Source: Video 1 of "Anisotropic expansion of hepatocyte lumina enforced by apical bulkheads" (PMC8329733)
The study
The authors isolate hepatoblasts (Dlk1+ liver progenitor cells) from embryonic mouse livers, let them differentiate into hepatocytes in culture, and study how neighbouring cells form the shared apical lumina called bile canaliculi (BC).

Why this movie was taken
It is part of the basic description of lumen formation in this culture; no knock-down is mentioned for it. It follows a lumen between two differentiating hepatoblasts. The same field is shown twice: brightfield on the left (grey) and LifeAct-EGFP on the right (green), which labels F-actin; actin is enriched at the apical surface. Cells were imaged live on a widefield epifluorescence microscope (20x objective) from day 3 of culture, one image every 10 min. The movie covers a 23-h window, played at 12,000 times normal speed; no clock is printed, and the window's start within the recording is not stated. Scale bar 10 µm.

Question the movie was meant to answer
How do the shape and size of the lumen between two cells change over time, and how is actin distributed around it?

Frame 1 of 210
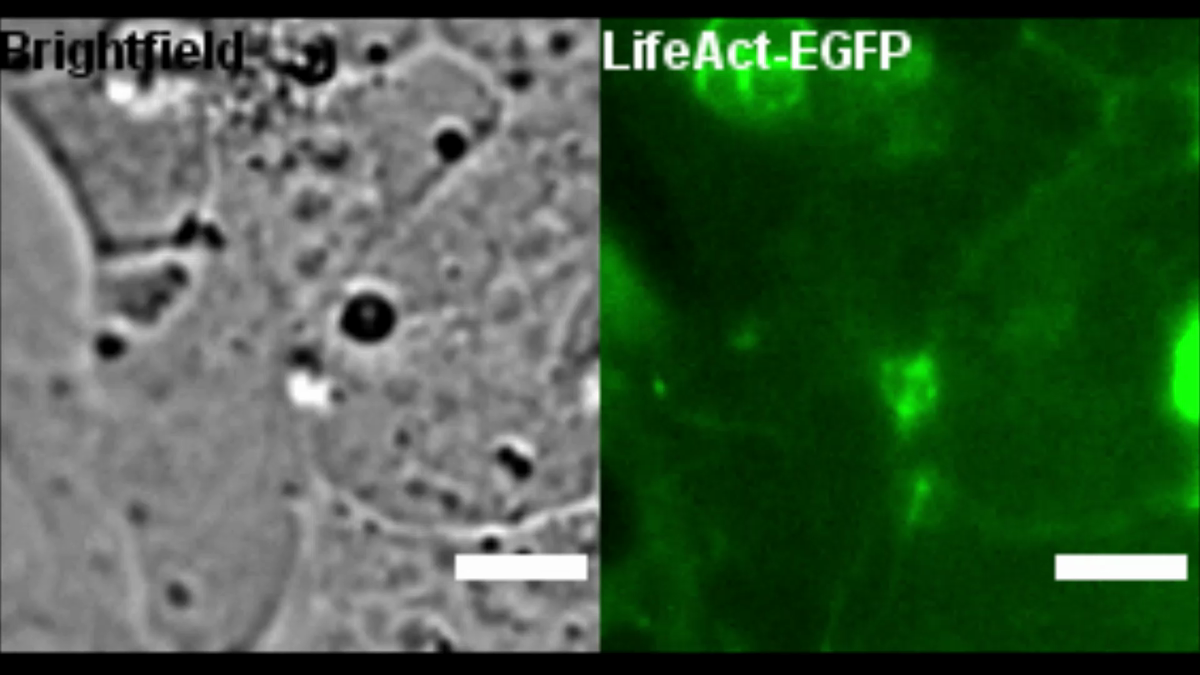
Two neighbouring hepatoblasts, differentiating into hepatocytes, have already set aside a small shared apical domain, the beginning of a bile canaliculus. Hepatocytes normally place their apical membranes within the contact between neighbours, so each cell supplies part of the lumen wall and tight junctions seal its edges. Known from other work, transporters pump bile salts and ions into the sealed space, water follows by osmosis, and the resulting pressure pushes against a contractile actomyosin cortex. Lumen size and shape therefore depend on secretion, leakage, membrane delivery and cortical tension, and the movie tests how these play out over 23 h.

At this point LifeAct-EGFP marks a compact, uneven F-actin ring about 4–5 µm across on the cell–cell border, with a dimmer centre. It coincides with a refractile bright spot in brightfield, which supports a small fluid-filled lumen rather than a solid actin clump, although widefield blur limits certainty. Actin is far weaker along the remaining contacts, so the cortex is already polarized. A smaller actin patch farther along the same border is possibly a second apical site or a junctional vertex. The dark round body beside the lumen is probably a lipid droplet.

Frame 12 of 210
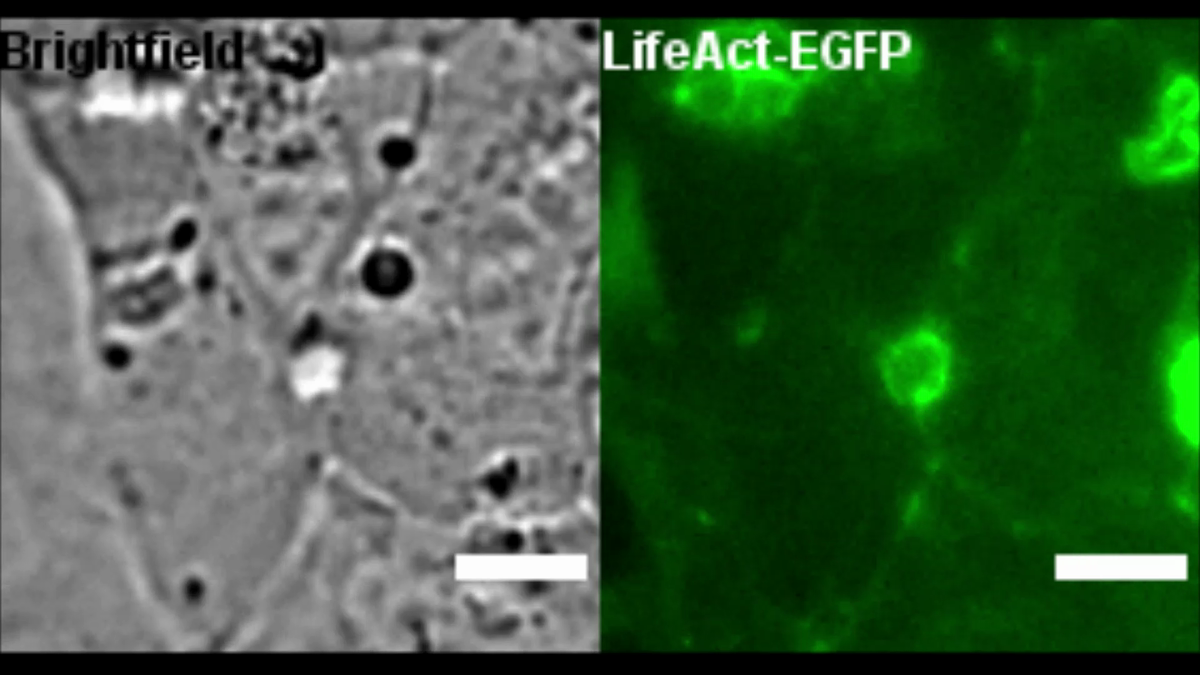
The small canaliculus is filling and rounding up. Over roughly 70 minutes its F-actin ring has gone from an uneven, angular patch to a nearly circular, continuous outline about 5–6 µm across with a clearly dimmer centre. The refractile spot in brightfield has grown with it, which strengthens the case for a fluid-filled lumen. Most of the rounding happened in the first half hour, followed by slower widening. A round profile is what pressure against a fairly uniform cortical tension would produce, so fluid entry is probably outpacing leakage, with apical membrane added to match. The ring stays actin-rich as it widens, which suggests that the cortex is replenished rather than diluted.

The second actin patch has not become a lumen. It has weakened into small spots along the border, which favours a junctional or vertex site. The surrounding cell edges shift considerably, yet the lumen remains at the contact, so the apical domain appears stably anchored there.

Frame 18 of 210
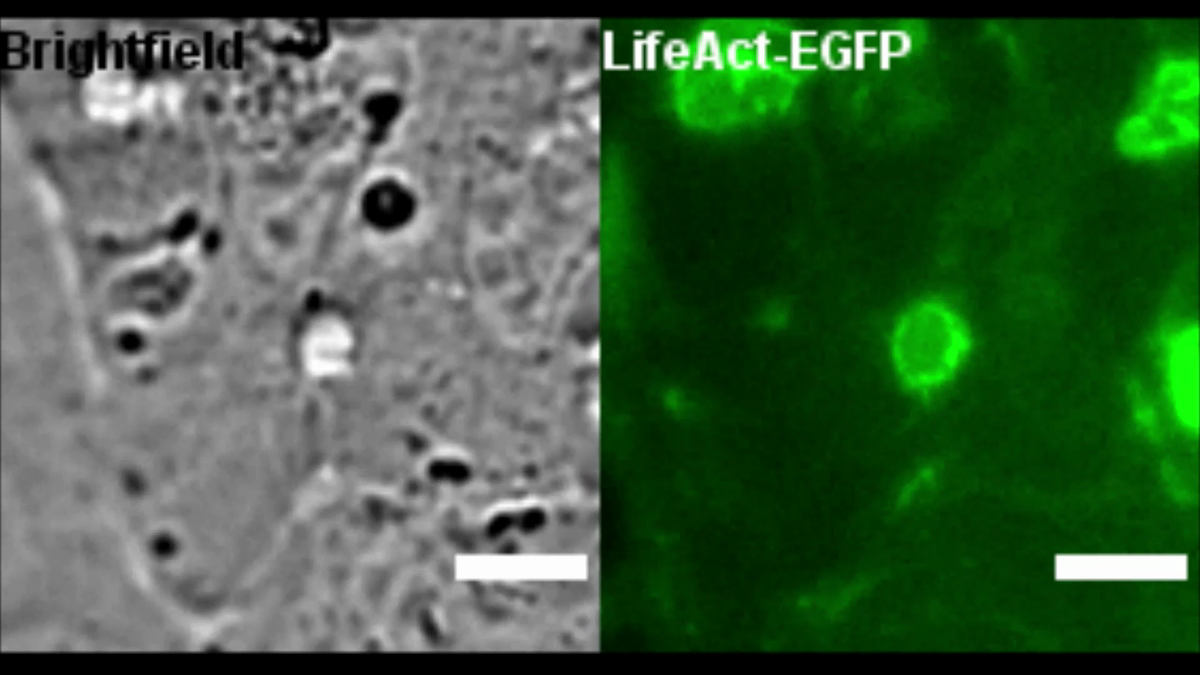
The canaliculus keeps enlarging slowly, and its fluid space shows the first sign of cross-structure. Over about 40 minutes its F-actin outline lengthens from roughly 6 to 7 µm while widening only slightly, leaving a smooth oval with its long axis near the line of the cell–cell contact. Midway the outline is briefly angular and drawn to a point at the end facing the lower contact, then it rounds out again. This fits net fluid entry stretching a wall under uneven tension, perhaps from the junctions at that end, although a small local contraction could look the same.

The refractile spot enlarges too, so the lumen itself is growing. From about the last 15 minutes a dark notch enters it from one side and extends into a faint transverse band, although no actin strand yet crosses the ring. The apical wall may be starting to fold inward there; the haze over the centre, probably actin above and below the lumen, could hide a thin strand.

The presumed lipid droplet travels several micrometres away while the lumen moves much less, which supports its anchorage at the contact. Actin farther along the border forms short streaks, with no second lumen.

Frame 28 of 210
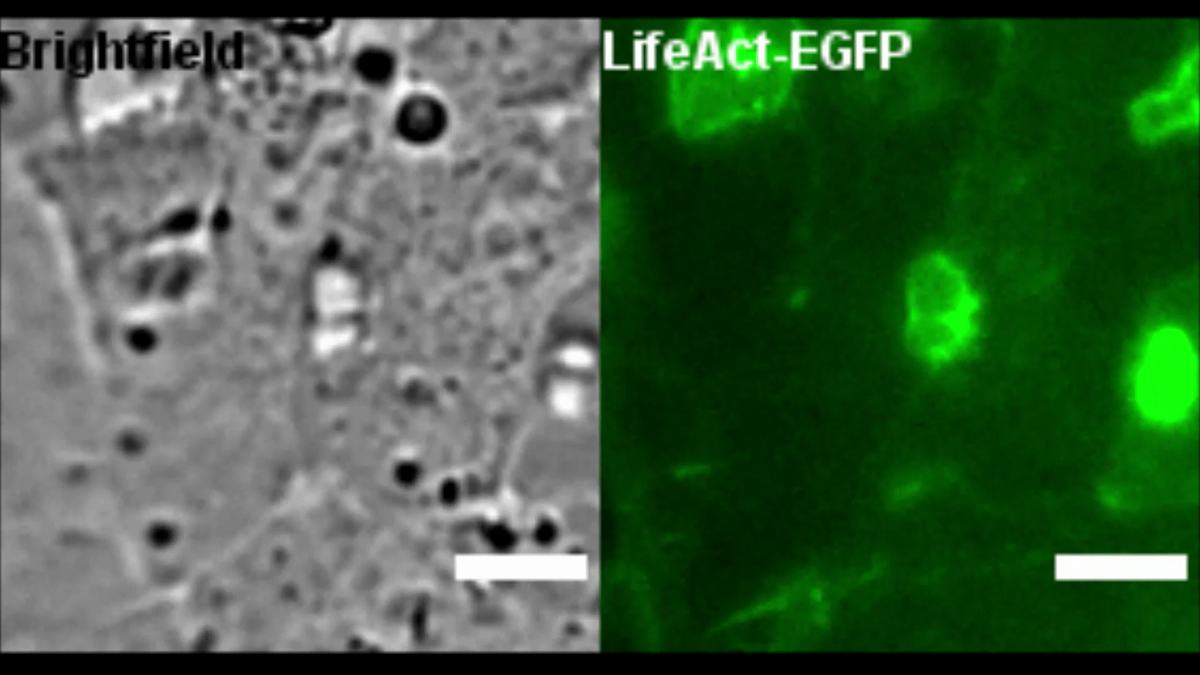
The canaliculus has stopped growing like a sphere and is lengthening along the cell–cell contact. Over about 65 minutes its F-actin outline extends from roughly 7 to 9 µm while staying close to 6 µm wide. Uniform wall tension would favour rounding, so the apical wall is probably resisting widening more than lengthening.

The wall is also becoming structured. The smooth rim turns uneven, especially on one side, and an actin-rich strand now crosses the lower part of the lumen. In brightfield, a dark transverse band, faint at the start, divides the refractile lumen more clearly from about the middle of the interval. The match suggests an inward fold or bridge of apical cortex that could tie the opposing walls together. An actin ridge above or below the lumen could look similar in widefield, and nothing shows that the lumen has split into two. A neighbouring refractile, actin-rich structure has a comparable dark band, so this may not be unique.

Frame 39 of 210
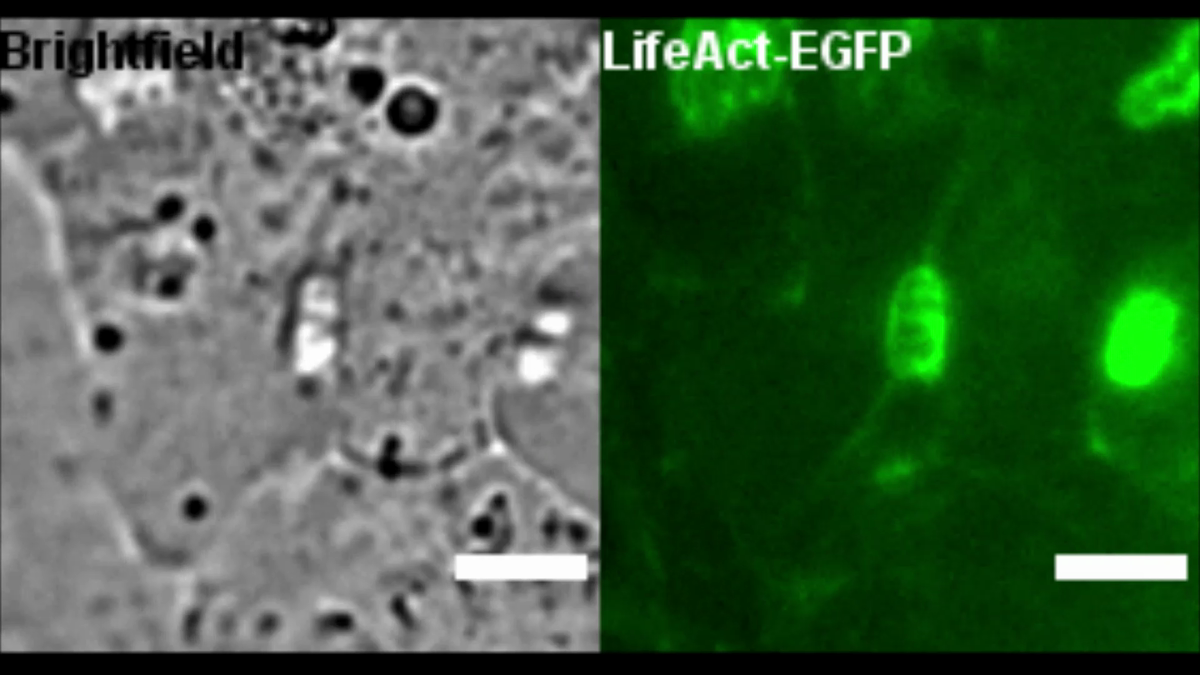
The canaliculus is becoming a narrow tube with a repeating wall structure. Over about 70 minutes its F-actin outline stays close to 9 µm long but narrows from roughly 5.5 to 4.7 µm, mostly early on, so the profile slims without clear net growth. Lateral cortical tension, some fluid loss or a change in depth could each explain this.

The single actin strand across the lumen persists, and late in the interval further strands join it, giving a ladder-like pattern. The refractile lumen is also segmented by dark bands, which favours transverse apical folds over one stray ridge. Known from other work, hepatocytes in this type of culture build such crossings, called apical bulkheads: each neighbour contributes half, the halves are joined by junctions, and contractile actomyosin inside lets them hold the opposing walls together (PMC9930133). The strands here are probably bulkheads, which would resist widening while leaving the ends free to extend. Widefield cannot show the junctions, or whether fluid still passes between segments.

Thin actin lines now run from both ends of the lumen along the cell–cell contact, probably junctional actin. Their straightness suggests tension along the border, which may help keep the lumen aligned.

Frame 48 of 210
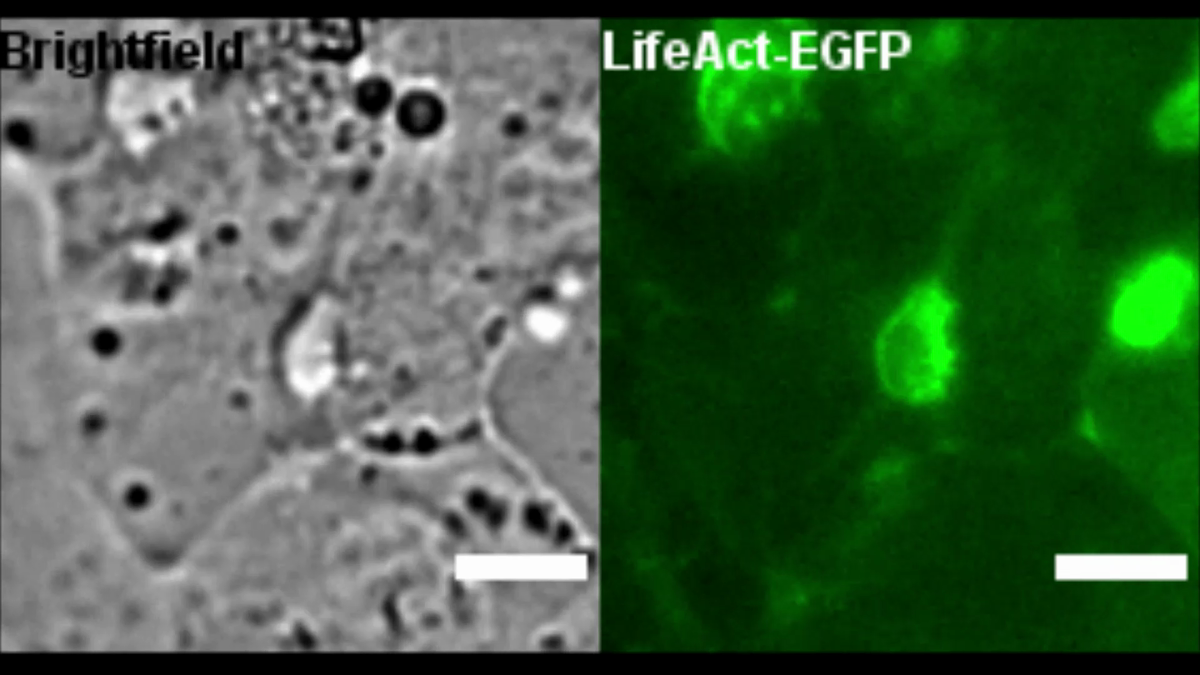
The canaliculus has reversed its slimming and swollen to one side, so the narrow, laddered form was not a stable tube. Over about an hour its F-actin outline widens from roughly 4.7 to 6 µm with little lengthening. One cell's wall bows outward and carries only a thin actin line, while the opposite wall stays straighter and keeps a thick actin band. The upper end tapers toward the cell–cell contact. A softer cortex yielding to pressure on one side would explain this, although a tilted lumen or unequal LifeAct levels could exaggerate the asymmetry.

The transverse strands fade early as the bulge starts, leaving short stubs on the actin-rich wall, and the refractile lumen loses most of its dark bands. If they were cross-braces, their loss probably let the walls separate.

By the end, the thick wall's outer edge turns jagged, with small refractile bumps beside it in brightfield. These may be small lumen outpockets pushing into that cell, or local cortical contraction.

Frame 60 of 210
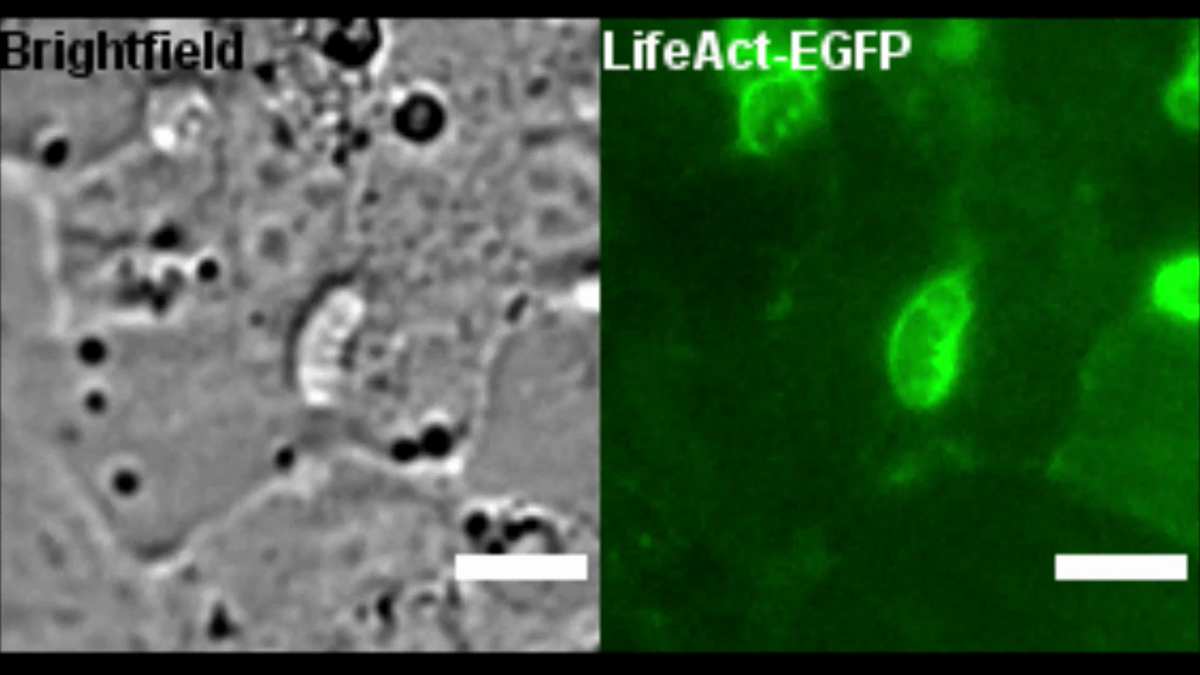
The canaliculus is lengthening along the contact again and bending, rather than continuing to balloon to one side. Over about 80 minutes its F-actin outline extends from roughly 9.5 to 11 µm. The bulge eases back slightly in the first 20 minutes, after which the widest part stays just under 6 µm, and the refractile lumen becomes a curved, bean-like tube. The outline covers more area as it lengthens, so this is probably net growth and not only a change of shape. The convex wall keeps its thin actin line, while the actin-rich wall becomes the inner side of the curve. Stronger contraction there, with the opposite wall yielding, could bend the lumen this way, though forces from the shifting cells could too.

The jagged outer edge smooths early and roughens briefly again before the end, so these bumps are probably short-lived. The transverse structures partly return: short actin stubs line the thick wall and match notches in the refractile lumen. They look like folds along one side, but a tilted lumen could make full crossings look partial.

A neighbouring actin-ringed structure shrinks and loses refractility, possibly a lumen losing fluid, so expansion is not uniform across the culture.

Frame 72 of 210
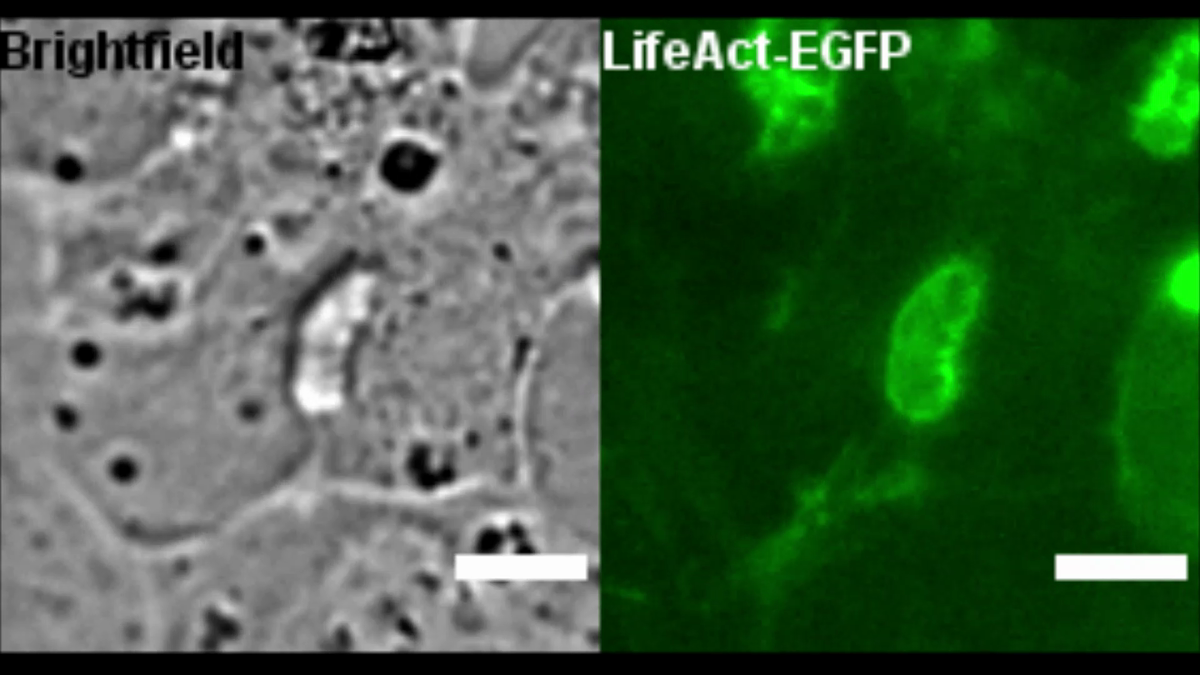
The canaliculus keeps growing as a tube. Over about 80 minutes its F-actin outline lengthens from roughly 11 to over 13 µm, while its middle stays near 5.5–6 µm wide. The refractile lumen extends with it and the area of the outline grows by about a third, so this looks like true luminal growth, probably from continued fluid entry and apical membrane addition, with the side walls still resisting widening. The tapered upper end becomes broader and blunter, which accounts for part of the gain.

The actin-rich inner wall thins from a thick band to a finer rim with bright spots, making the two sides more alike. The bend persists, so strong contraction of that wall may not be needed to hold it. Notches along this wall keep changing and are shallower by the end, which favours remodelling partial folds over fixed partitions.

Below the lumen, branching actin bundles appear midway and strengthen near the border with the next cell, which straightens in brightfield. They probably reflect tension or spreading there. The neighbouring actin-ringed structure becomes ragged and loses its open centre, consistent with collapse, although contraction or a tilt out of view could look the same.

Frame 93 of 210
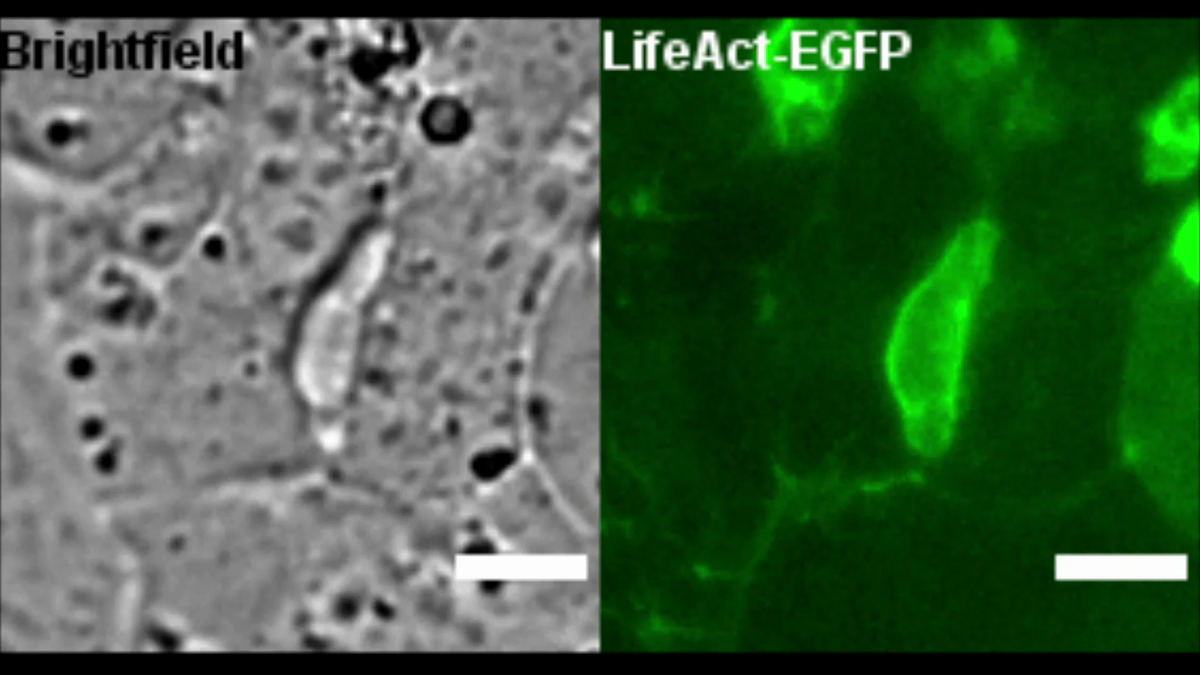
The canaliculus is now extending along the contact by growing narrow ends from a wider middle. Over about 2 h 20 min its F-actin outline lengthens from roughly 13 to 18 µm, while the middle stays near 6 µm wide. The upper part first kinks toward one cell, then narrows, straightens and lengthens in the second half. The lower end advances mainly late, when a small refractile tip appears beyond a dark notch crossed by actin. This is probably a constriction or a new outpocket; widefield cannot show whether it is open to the main lumen. Fluid pressure may be opening the contact at both ends while cortical actin limits widening, though pulling by the shifting cells could also draw the tube out and straighten it.

The inner wall's notches largely smooth out and the dark bands fade, so the earlier folds are not permanent partitions. Below, loose actin bundles condense into a thin line along the next cell's border, reaching nearly to the lumen tip. That suggests junctional tension there, perhaps helping to orient this end.

Within the first hour or so the neighbouring actin-ringed structure regains an open ring, capped by a thick actin bar. Its earlier loss of an open centre was therefore not a lasting collapse.

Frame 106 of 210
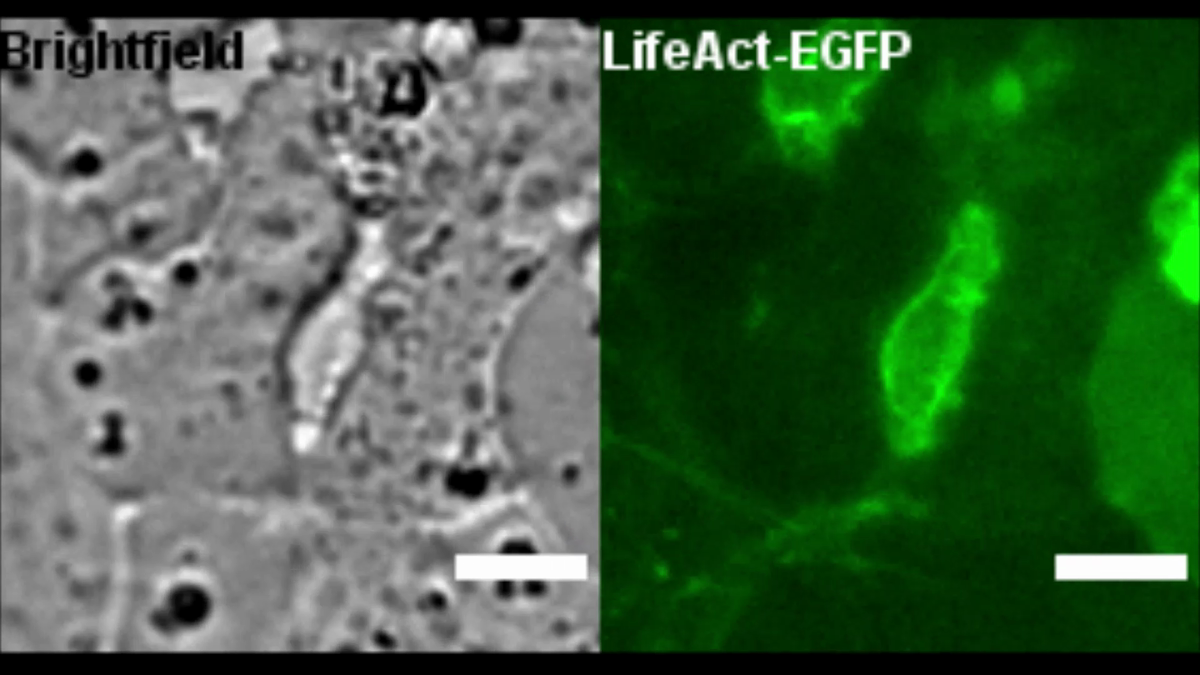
The canaliculus has nearly stopped lengthening and is pinching into a beaded tube instead. Over about 85 minutes its F-actin outline goes only from roughly 18 to 19.5 µm, while the middle stays about 6 µm wide. A thin actin line first crosses the base of the upper extension, and a waist then forms there that also narrows the refractile lumen. A smaller constriction persists above the bead-like lower tip. Local actomyosin contraction or renewed apical folding could cause this, but the refractile lumen still looks continuous through the waist, so separation is not shown.

Late in the interval, short actin-rich projections appear around the waist, mainly on one side, and another near the lower end. These may be small outpockets where fluid pushes through a locally weakened cortex, or actin-rich spikes.

The actin bundle along the next cell's border broadens and moves away from the lower tip, which does not follow. That weakens the earlier suggestion that tension there guides this end.

